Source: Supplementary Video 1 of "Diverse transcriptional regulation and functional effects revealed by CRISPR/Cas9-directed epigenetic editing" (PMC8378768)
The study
The authors use a dead Cas9 fused to the catalytic domain of the DNA methyltransferase DNMT3A, steered by guide RNAs, to add DNA methylation to the promoter of the gene IGFBP2 in human cell lines. They test what this does to gene expression, cell shape and cell migration.

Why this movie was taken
It shows a control. The cells are clone 1 of the human breast cancer line MCF7 (old batch), derived from cells transfected with dCas9-DNMT3A and a pool of three non-targeting guides (label: C1_sgRNA1-3, position 1). Other movies show clones given IGFBP2 guides. Nuclei carry H2B-Dendra2 (green), to follow migration and divisions; membranes carry MARCKS-mTurquoise2 (cyan), to show cell shape. Single panel, live confocal imaging with a 25x water objective, one frame every 12 min, clock in h:min from 00:00 to 14:36. Scale bar 100 µm. The image area of the last frame is essentially blank.

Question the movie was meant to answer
How do control MCF7 cells look and behave over about 14 hours, in shape, movement and division, as a baseline for comparison with the edited clones?

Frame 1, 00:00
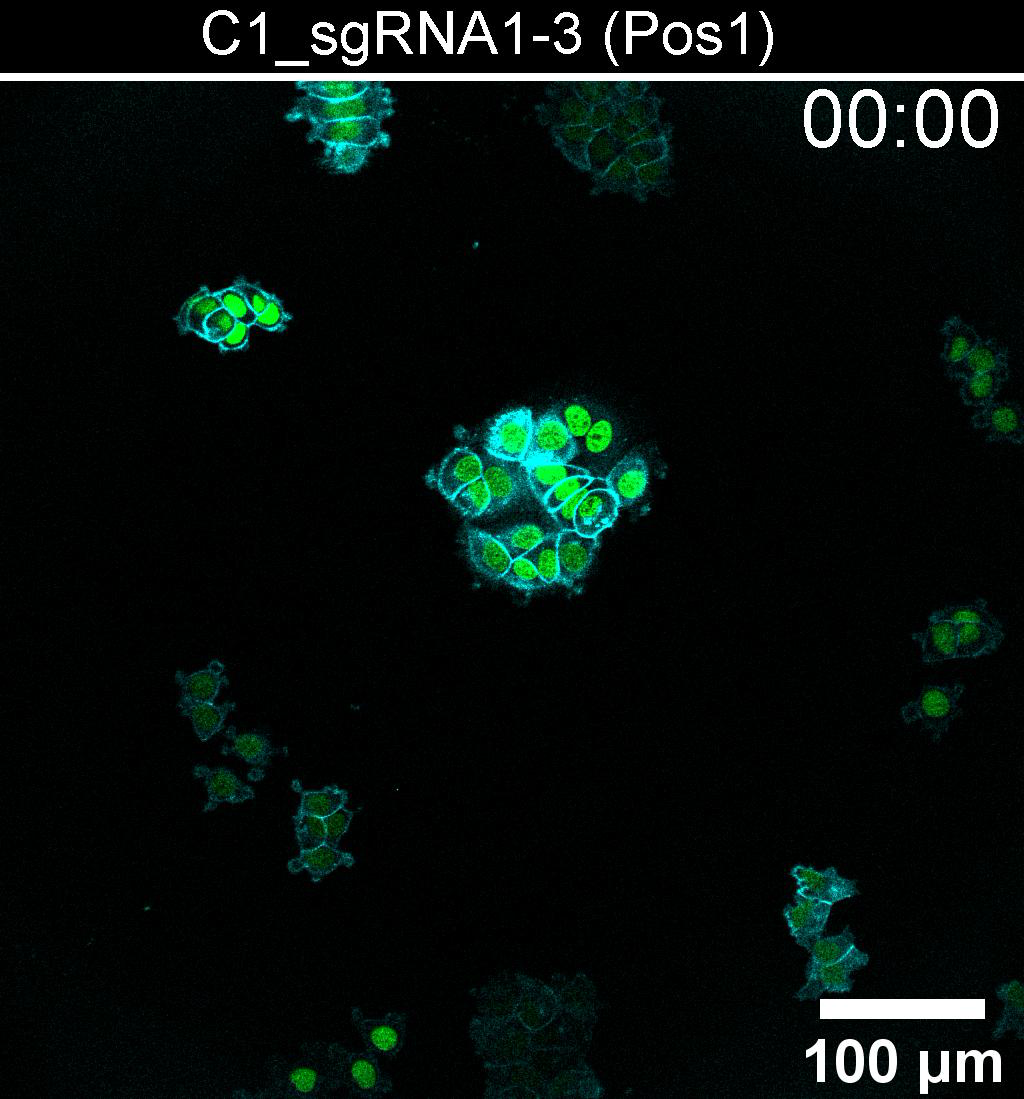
MCF7 cells are luminal breast cancer cells that keep much of their epithelial character. From other work, the line is non-aggressive and luminal epithelial-like, with only rare more invasive cells (PMC3087322). Here MARCKS-mTurquoise2, anchored in the inner face of the plasma membrane, outlines each cell, while H2B-Dendra2 sits in chromatin and will report nuclear movement and mitosis. This clone derives from cells given dCas9-DNMT3A with non-targeting guides, so the methyltransferase should not have been directed to the IGFBP2 promoter, although in other cells the fusion alone can cause some guide-independent methylation (PMC5888497). Its behaviour sets the baseline for judging whether editing loosens contacts, changes shape or alters migration.

At the start the cells are clearly cohesive: most sit in islands of two to about seventeen, with few singles and much open substrate between. Neighbours press together along straight, strongly labelled borders, where two membranes lie side by side. Free edges instead carry short lobes and ruffles, probably actin-driven protrusions probing the substrate. Most nuclei are smooth ovals, some with dark gaps that are probably nucleoli, so the population looks mainly interphase. In the central island, one rounded cell has a mottled nucleus, so it may be in prophase; it also holds bright internal membrane, possibly endocytic vesicles. Marker levels vary widely, and two nuclei there have almost no membrane outline, suggesting uneven reporter expression, though focal height may contribute.

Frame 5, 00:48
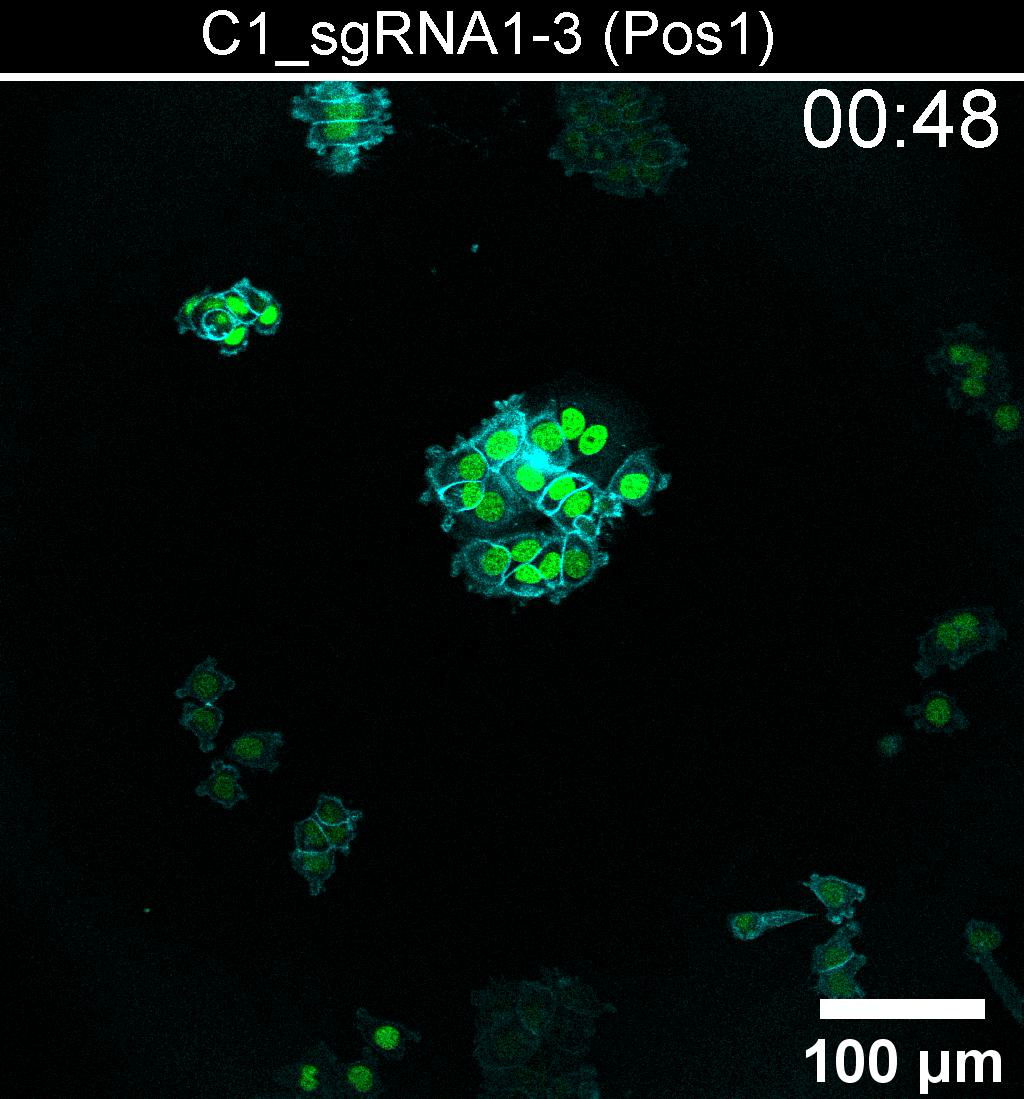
MCF7 cells in this clone are dividing and, in places, breaking contact within the first hour. In the central island, the rounded cell was entering mitosis. Its H2B-Dendra2 condenses into a compact mass by 00:12, then a narrow bar like a metaphase plate at about 00:24 to 00:36, and its bright internal membrane is no longer seen. By 00:48 its outline has become two small, ruffled profiles, consistent with cytokinesis, but I cannot make out two daughter chromatin masses, so blebbing death is not excluded. Near the bottom edge, a loose cell's nucleus becomes pinched into two lobes, but it stays a single body through about half an hour, too slow for anaphase; it is probably a folded interphase nucleus.

One cell in the lower-right cluster crawls away from its partner, its nucleus moving about 35 µm in 48 minutes. It stretches into a thin tail still pointing at that neighbour, probably because the rear adheres while the front advances. So even this control contains motile cells, although the larger islands stay cohesive.

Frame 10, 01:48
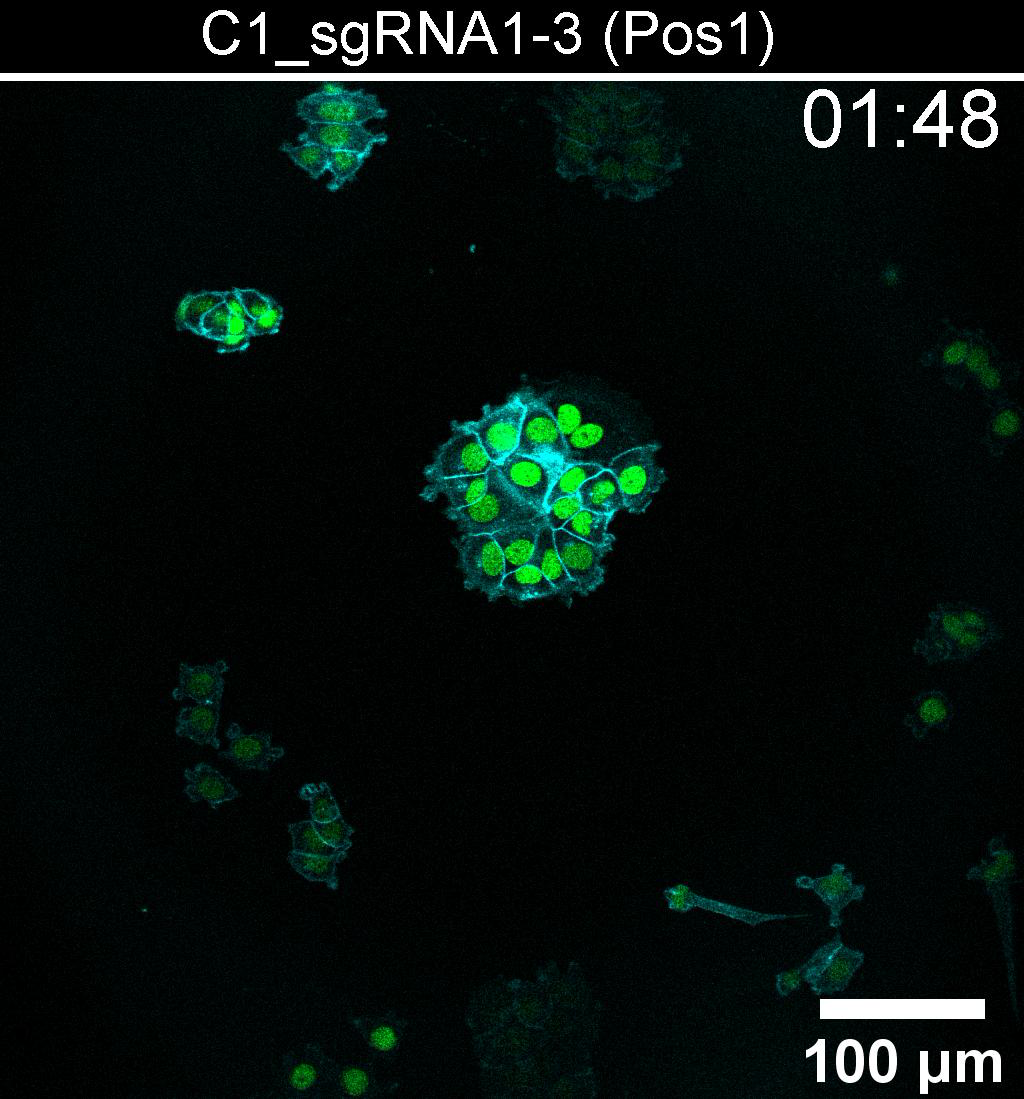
The dividing cell in the central island completes cytokinesis, and its daughters rejoin the epithelial sheet, which rules out the death I could not exclude. By 01:00 to 01:12 each small rounded profile holds its own compact H2B-Dendra2 mass, and in one daughter a bright patch of internal membrane lies beside it, so the compartment seen before mitosis may have been inherited. By 01:48 these have become larger nuclei in flattened cells with straight MARCKS-labelled borders, probably as chromatin decondenses and adhesions and junctions are rebuilt. The spreading daughters help close the gap that separated the upper and lower parts of the island. The cluster at the top edge may have divided too: one dim, rounded cell is replaced by two small nuclei by 01:24.

The pinched nucleus near the bottom edge smooths out from about 01:00, without division.

The migrating cell advances its nucleus another 40 µm or so, while its tail tip stays near its former partner. The tail roughly doubles in length, so rear adhesion release, rather than front advance, probably limits its escape.

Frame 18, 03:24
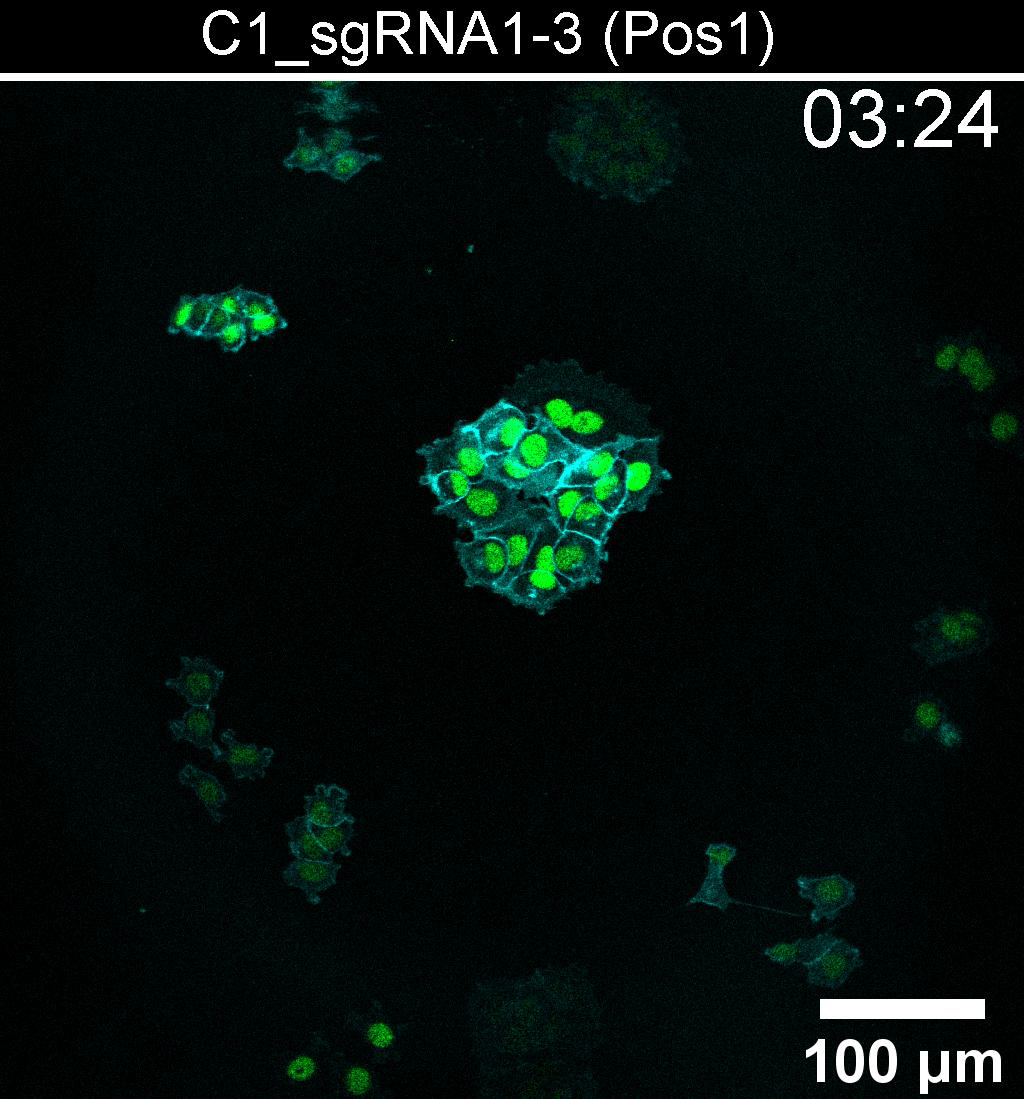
The migrating cell loses directional persistence while its rear stays tethered. Its nucleus advances about 20 µm more by 02:12 to 02:24, then the cell draws in its long extension, turns sideways and brings the nucleus some 60 µm back toward its former partner by 03:24. Its tail thins to a thread still reaching that neighbour, probably a retraction fibre. This quick return along the tail suggests that the front lost its grip while the stretched tail still pulled; weak front adhesion or loss of polarity would both fit, so rear release is unlikely to be the only limit.

The central island remains cohesive while its cells rearrange. Its two poorly outlined nuclei lie within a broad, faint lamella that spreads over open substrate, so weak or thinly spread MARCKS signal hid a cell edge. I see no border between these nuclei, so one binucleate cell is possible. Neighbouring nuclei shift position, and a small gap reopens between the upper and lower parts by about 03:00, suggesting that local contacts remain remodelable. The cluster at the top edge also pulls apart, leaving a gap between its outer cells and the rest by 03:00. No new division is clear.

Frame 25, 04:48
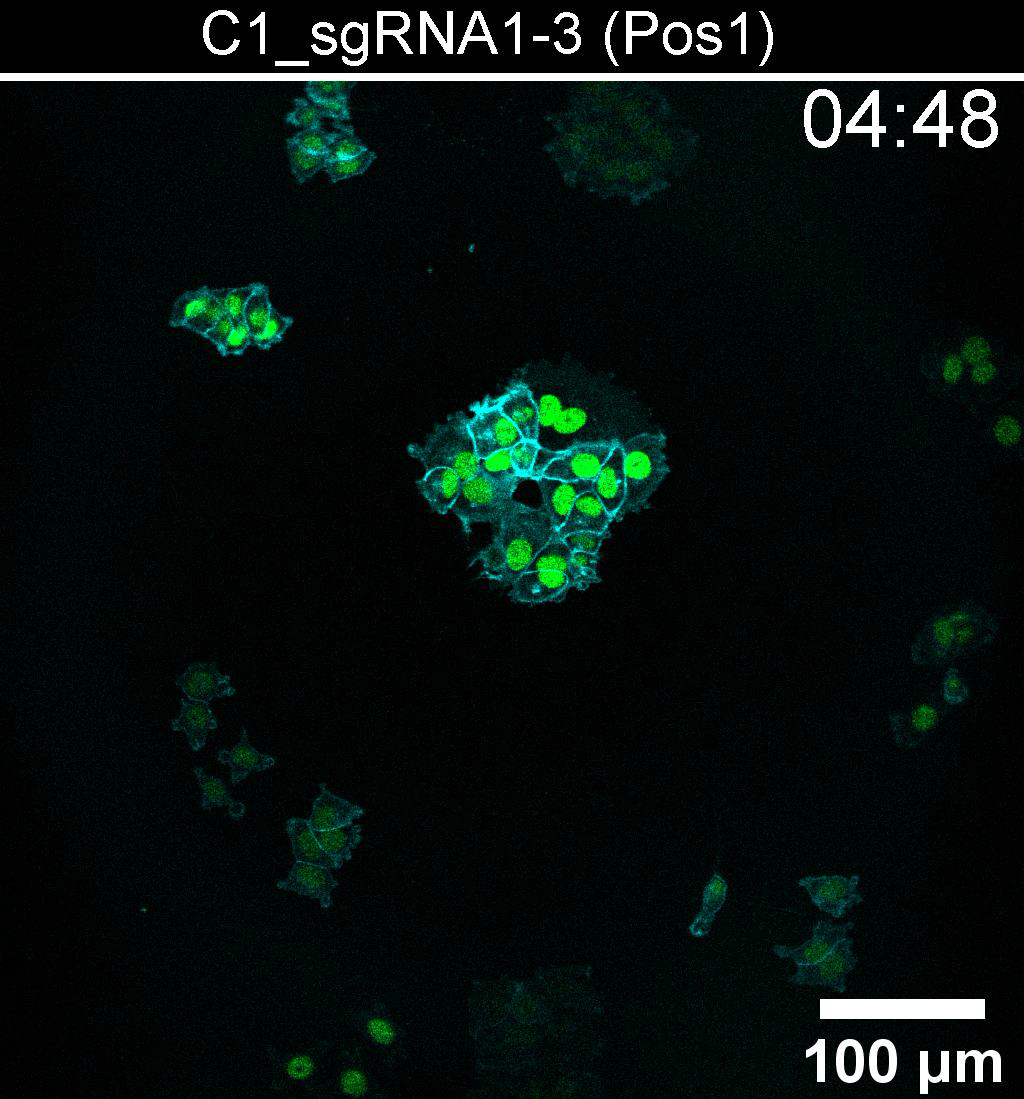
Three cells of the central island enter mitosis within about an hour, so this control epithelium is dividing while its neighbours stay joined. In the upper part, a cell with a large oval nucleus rounds up by 03:48 to 04:00, with a strong MARCKS-labelled rim, then becomes two small profiles by 04:24, each holding a compact H2B-Dendra2 mass. By 04:48 the daughters are forming straight borders. In the lower part, a cell at the free edge rounds up and its H2B-Dendra2 narrows to a bar like a metaphase plate at 04:12; its chromatin then leaves the focal plane, with spiky retraction fibres marking its former outline. At the opposite margin a third cell shrinks and rounds from 03:36, shows a small compact chromatin mass at 04:36 and has two nuclei in separate profiles by 04:48. In other epithelia, confined mitotic cells can be pushed out of the layer and return as daughters (PMC4696517), which could explain chromatin lost from view. The gap between upper and lower parts widens into a distinct hole, perhaps because rounding pulls on nearby contacts.

The paired nuclei in the broad lamella still move together, which supports one binucleate cell.

The migrating cell comes free of its tether by 04:24, leaving a faint strand on the substrate, yet shortens into a compact spindle instead of moving off. Release alone therefore does not restore migration; weak protrusion or polarity probably limits it.

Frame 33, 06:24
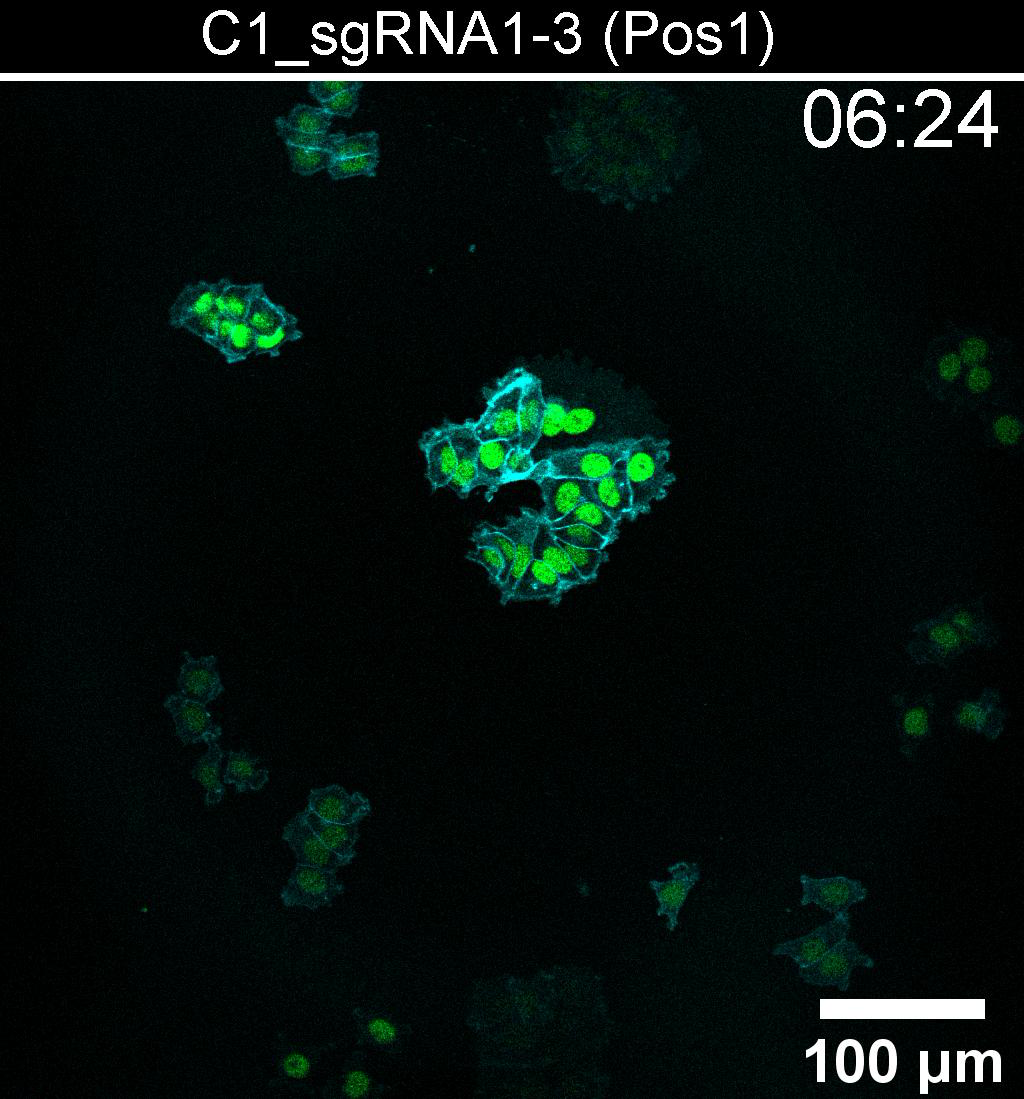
The central MCF7 island tears open along one side, showing that this control epithelium can lose contacts locally while most junctions hold. The hole stays enclosed until about 05:48, then the thin bridge on its outer side gives way by 06:12. The upper and lower parts draw back within two frames, leaving a cleft but staying joined on the far side. This abrupt recoil after slow widening suggests tension across a weak contact; the strong MARCKS-labelled upper margin may be folded or thickened membrane on a contracting edge. Beside the tear, one upper cell's nucleus drops out of view from 06:12 as its body draws in, perhaps because it is rounding up.

In the lower part, the cell that formed a metaphase-like bar finishes dividing: its chromatin returns to view from 05:12, and by 06:00 two small nuclei lie on either side of a new membrane. The pair at the opposite margin flattens behind a straight shared border. Mitotic rounding so near the bridge may have weakened it, but the movie does not report junction strength.

Elsewhere, two loose cells at lower left meet each other by 06:12, so contacts also form; near the right edge, two small cells share a straight border from about 05:36 and move as a doublet. The migrating cell shortens, stretches sideways and becomes multipolar by 06:24. Its nucleus gains nearly 30 µm, so it is still motile, but with unstable polarity.

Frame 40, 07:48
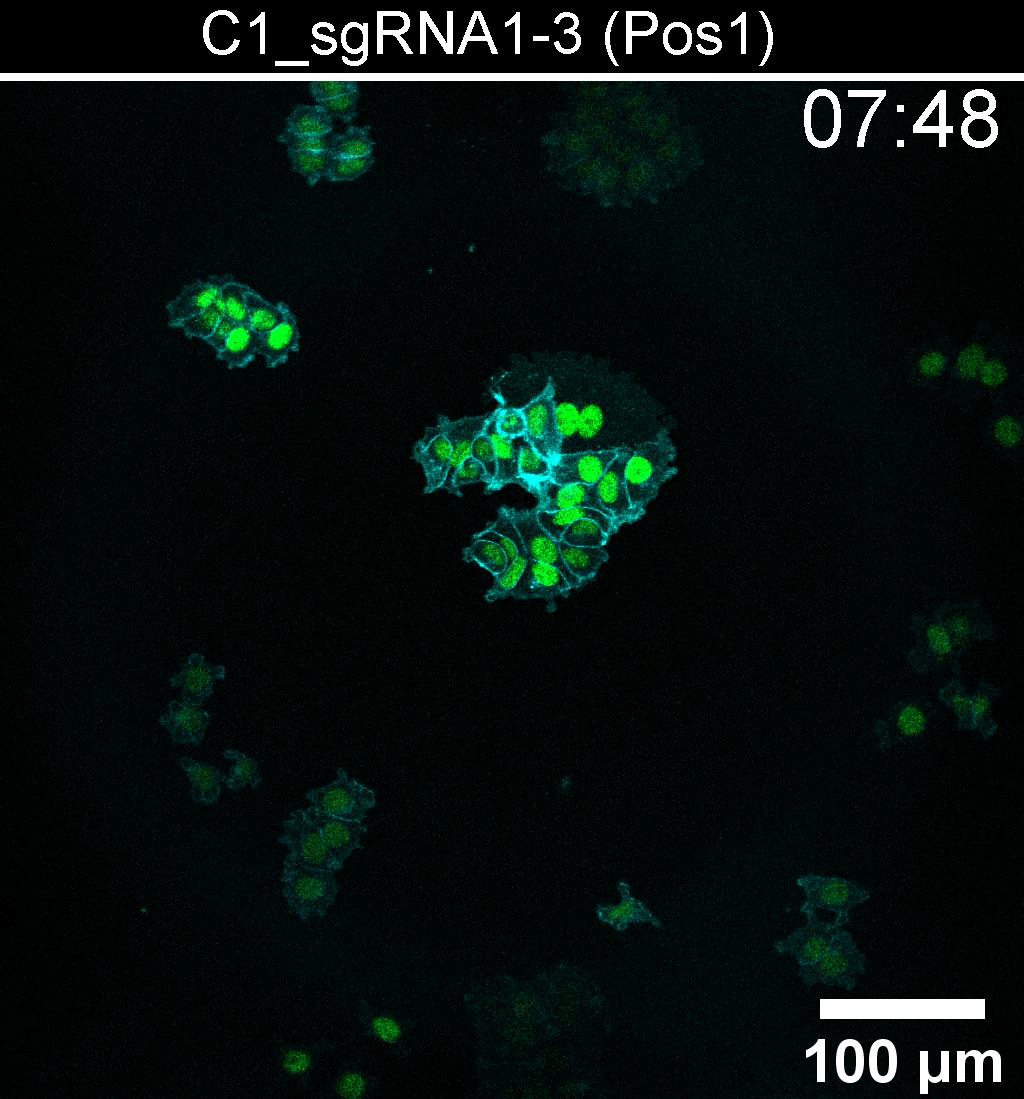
The upper part of the central island keeps contracting, rearranging and probably dividing after the tear, so losing that contact has not let it settle. A membrane flap ruffles out over the broad lamella at 06:36 to 06:48, then the outer margin draws inward, leaving bright strands probably representing retraction fibres. Near the cleft, where one nucleus dropped from view at 06:12, two small cells with dim nuclei and curved borders emerge from 07:24 to 07:48; they are probably the daughters of that cell, though a mitotic figure was never in view and uncovering of a hidden neighbour is possible. By 07:36 another cell at the outer margin has rounded, with a strong MARCKS-labelled rim persisting at 07:48. Its H2B-Dendra2 shrinks from a full nucleus at 07:24 to small bright clumps, so it is probably in mitosis with much of its chromatin out of focus. The faint lamella extends further around this retreating edge, and its paired nuclei shift together. The cleft remains open, without resealing.

The migrating cell stretches into a spindle at 06:36, contracts by 07:12, then sends out several protrusions. Its nucleus gains about 30 µm, now away from its former partner, so repeated repolarisation still yields net movement.

At lower left, the upper and lower pairs separate, suggesting that contacts between these sparse cells are short-lived.

